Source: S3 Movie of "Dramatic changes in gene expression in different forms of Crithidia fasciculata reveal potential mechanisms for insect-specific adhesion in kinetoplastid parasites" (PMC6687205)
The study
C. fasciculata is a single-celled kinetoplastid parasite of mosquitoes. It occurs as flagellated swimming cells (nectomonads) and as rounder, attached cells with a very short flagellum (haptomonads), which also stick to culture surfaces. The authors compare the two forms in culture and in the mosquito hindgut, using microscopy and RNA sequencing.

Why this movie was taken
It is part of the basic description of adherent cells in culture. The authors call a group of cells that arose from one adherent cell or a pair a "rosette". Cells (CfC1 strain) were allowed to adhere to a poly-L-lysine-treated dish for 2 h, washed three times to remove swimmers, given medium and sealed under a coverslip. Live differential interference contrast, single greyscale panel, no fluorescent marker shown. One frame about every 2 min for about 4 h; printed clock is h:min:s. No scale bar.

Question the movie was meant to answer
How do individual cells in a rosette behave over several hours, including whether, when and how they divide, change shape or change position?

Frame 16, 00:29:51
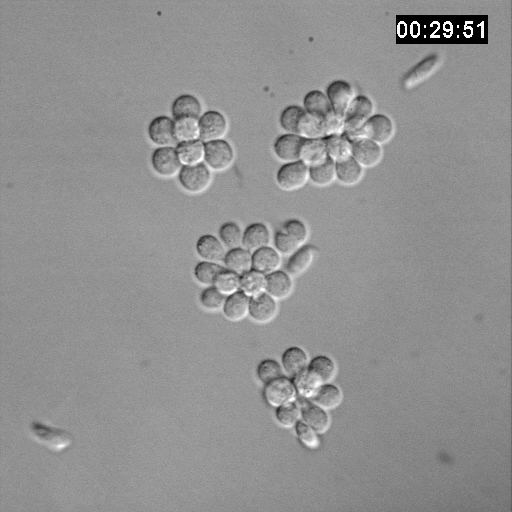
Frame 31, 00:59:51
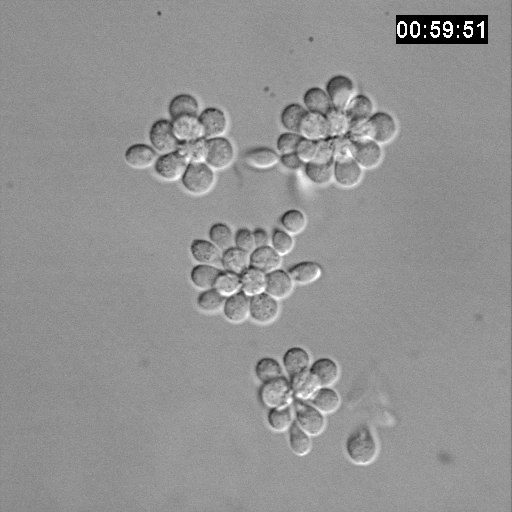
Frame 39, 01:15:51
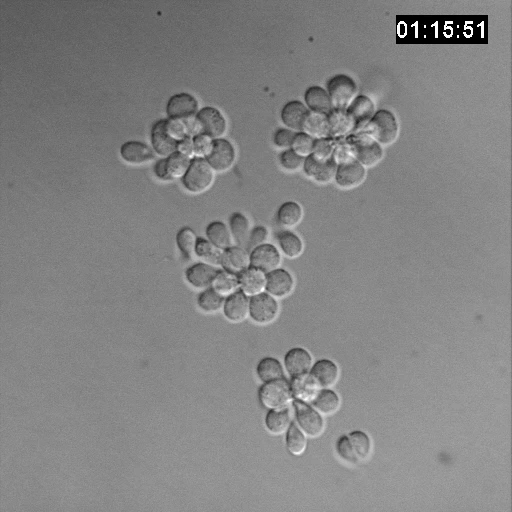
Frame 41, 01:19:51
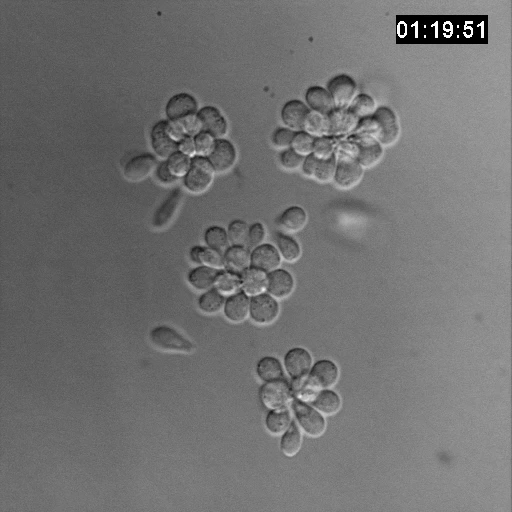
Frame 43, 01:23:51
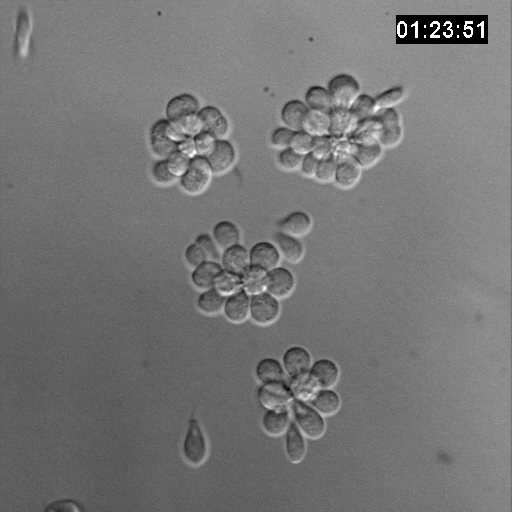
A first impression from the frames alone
An attached cell seems to grow a flagellum while keeping its anchor for about three hours, without dividing or leaving. Seen: the rounded cell cleaves (frames 14-25), one daughter is gone by about frame 44, and the other's place is occupied in every sampled frame afterwards. Its narrow end stays at nearly one spot while the body swings through a wide arc and turns from round to spindle-shaped. A thin filament appears at that end intermittently from about frame 74 and is still seen at frame 118. Established: haptomonads have a very short flagellum and attach through its modified tip. Inference: flagellar growth and loss of adhesion may be separable, giving an intermediate state that is flagellated, tethered and non-dividing. If the tip is still the anchor, a free filament is hard to explain unless it is a second flagellum or the hold has moved to the flagellar base.

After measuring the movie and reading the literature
A tethered parasite shows a free filament
In one of one pair followed, a parasite beside a rosette stayed pinned near its front end for about two and a half hours after its sister left, and a thin free filament, probably its flagellum, was seen in the later frames; whether that flagellum grew cannot be told, because a test showed the earlier frames would nearly always have hidden it.

The test the headline most needs came out against it. To say a flagellum grew, early frames must be able to show one. Artificial lines placed at the anchor were found 1-10 times in 112 tries in frames 45-72, but 23-49 times in 196 later. The filament's late appearance may only reflect how the cell lies. Growth is untested, not shown.

What is seen, in one cell: a rounded parent beside the middle rosette cleaves in frames 14-25; both daughters are visible until frame 43, one from frame 45. That place is occupied in 77 of 77 remaining frames. The narrow end stays nearly fixed (17 hand-read frames, SD 1.8 and 2.5 px) while the body swings through more than 180 degrees and dish specks do not move. It is not perfectly fixed: it steps about 5 px at frames 91-92. A thin line leaves the narrow end in 6 of 49 later frames, against 5 of 490 blank spots and 3 of 1126 rosette-margin spots; at a stricter threshold, 2 of 49 against 0 of 490. Its far end points in different directions, so I infer a free flagellum and a hold at or near its base.

The change from round to elongated is not special: all 3 rosettes that could be measured became more lobed, as Fig 3B also shows. Not dividing says little: 3.2 h is below the paper's mean interval of 3 h 48 min.

A base hold is known. In this species adhesion starts near the flagellar base, and the flagellum then shortens over about 2 h, sometimes with a division first (PMC11520290). Early adhesion is reversible in Leishmania (PMC10195081). One other solitary cell in this movie settled, divided with a thread at its tip and was gone within about half an hour. The source paper proposes flagellar growth before daughters detach, and Fig 3B includes this cell unremarked.

What is left as new is one pair of sisters parting more than 2.5 h apart, where the paper says such pairs leave almost together and a review says fates look symmetric. The pair sits outside the rosette, and I found no matching case in the parts of S1 and S2 examined.

Verdict: a real, anchored cell that very probably bears a free flagellum. Arrested on the way in, or starting on the way out, is undecided. Replacement by a swimmer between frames (about 0.1) is not excluded. Seconds-scale imaging with an axoneme marker would settle it.

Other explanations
A. Flagellar regrowth while anchored (return towards the swimming form): about 0.15-0.2, overlapping with the best explanation. For: elongation and later hits. Against: earlier frames could not have shown the filament (1-9% of injected lines found); elongation is shared by 3 of 3 measurable rosettes and visible in Fig 3B.
B. Replacement by a swimmer between frames: about 0.1. For: 2-min gaps; swimmers in contact at frames 44 and 59; abrupt turns at 89-90 and 96-97; the 5 px anchor step at 91-92; a cell settles elsewhere. Against: no empty frame in 77; area steady (1106, 1058, 1106, 1085 px in frames 89-92; 1042, 989 in 96-97).
C. Debris or a passing cell's flagellum: about 0.03. Against: hits sit at the narrow end, far above both control sets.
D. Second flagellum while the first anchors: about 0.03-0.05. DIC cannot count flagella; no cleavage follows before the end.
E. Stage drift or repeated frames: excluded.

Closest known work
PMC11520290 (opened in passages), nearest: C. fasciculata live imaging; first hold near the flagellar base, flagellum shortens for about 2 h, final hold at the tip of the short flagellum; rare division before full retraction; when a pair attaches, one cell typically detaches. Same: base hold with a free distal flagellum, one of two partners leaving. Differs: swimmer-to-attached direction. Left as new: one pair of post-division sisters parting more than 2.5 h apart, n = 1.
PMC10195081 (opened in passages): Leishmania; stages 1-3 of adhesion reversible (3 of 10 left), cells move about a fixed point. Differs in species and duration.
PMC10734937, review (opened in passages): base attachment in C. fasciculata and Paratrypanosoma; cites the source paper for symmetric daughter fates and reversible attachment.
PMC6687205 (source): see above.
Not readable: PMC5676924, Paratrypanosoma flagellar remodelling; Brooker 1971, attachment and detachment in C. fasciculata, known only from the review's list. Either could contain this.

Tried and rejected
Automatic pivot fit: merges with the rosette in all of 73-89 and many other frames, so tips were read by hand. Filament detectors in checks (error) and 22 (threshold set on a rosette, no hits even on a visible filament) discarded for a check. Absence of the filament before frame 73 rejected as evidence: injected lines were missed 91-99% of the time there. The p = 0.004 against frames 1-72 is dropped for the same reason. Elongation as a sign special to this cell rejected (3 of 3 measurable rosettes; the upper-right one had no usable early frames). 'Non-dividing' as a distinct state rejected. 'Distal tip is the anchor' disfavoured: the far end moves around. Spindle cell at upper right, frames 109-121, is not a repeat: its narrow end does not stay put. Not possible here: seconds-scale motion, counting flagella, locating a plaque.

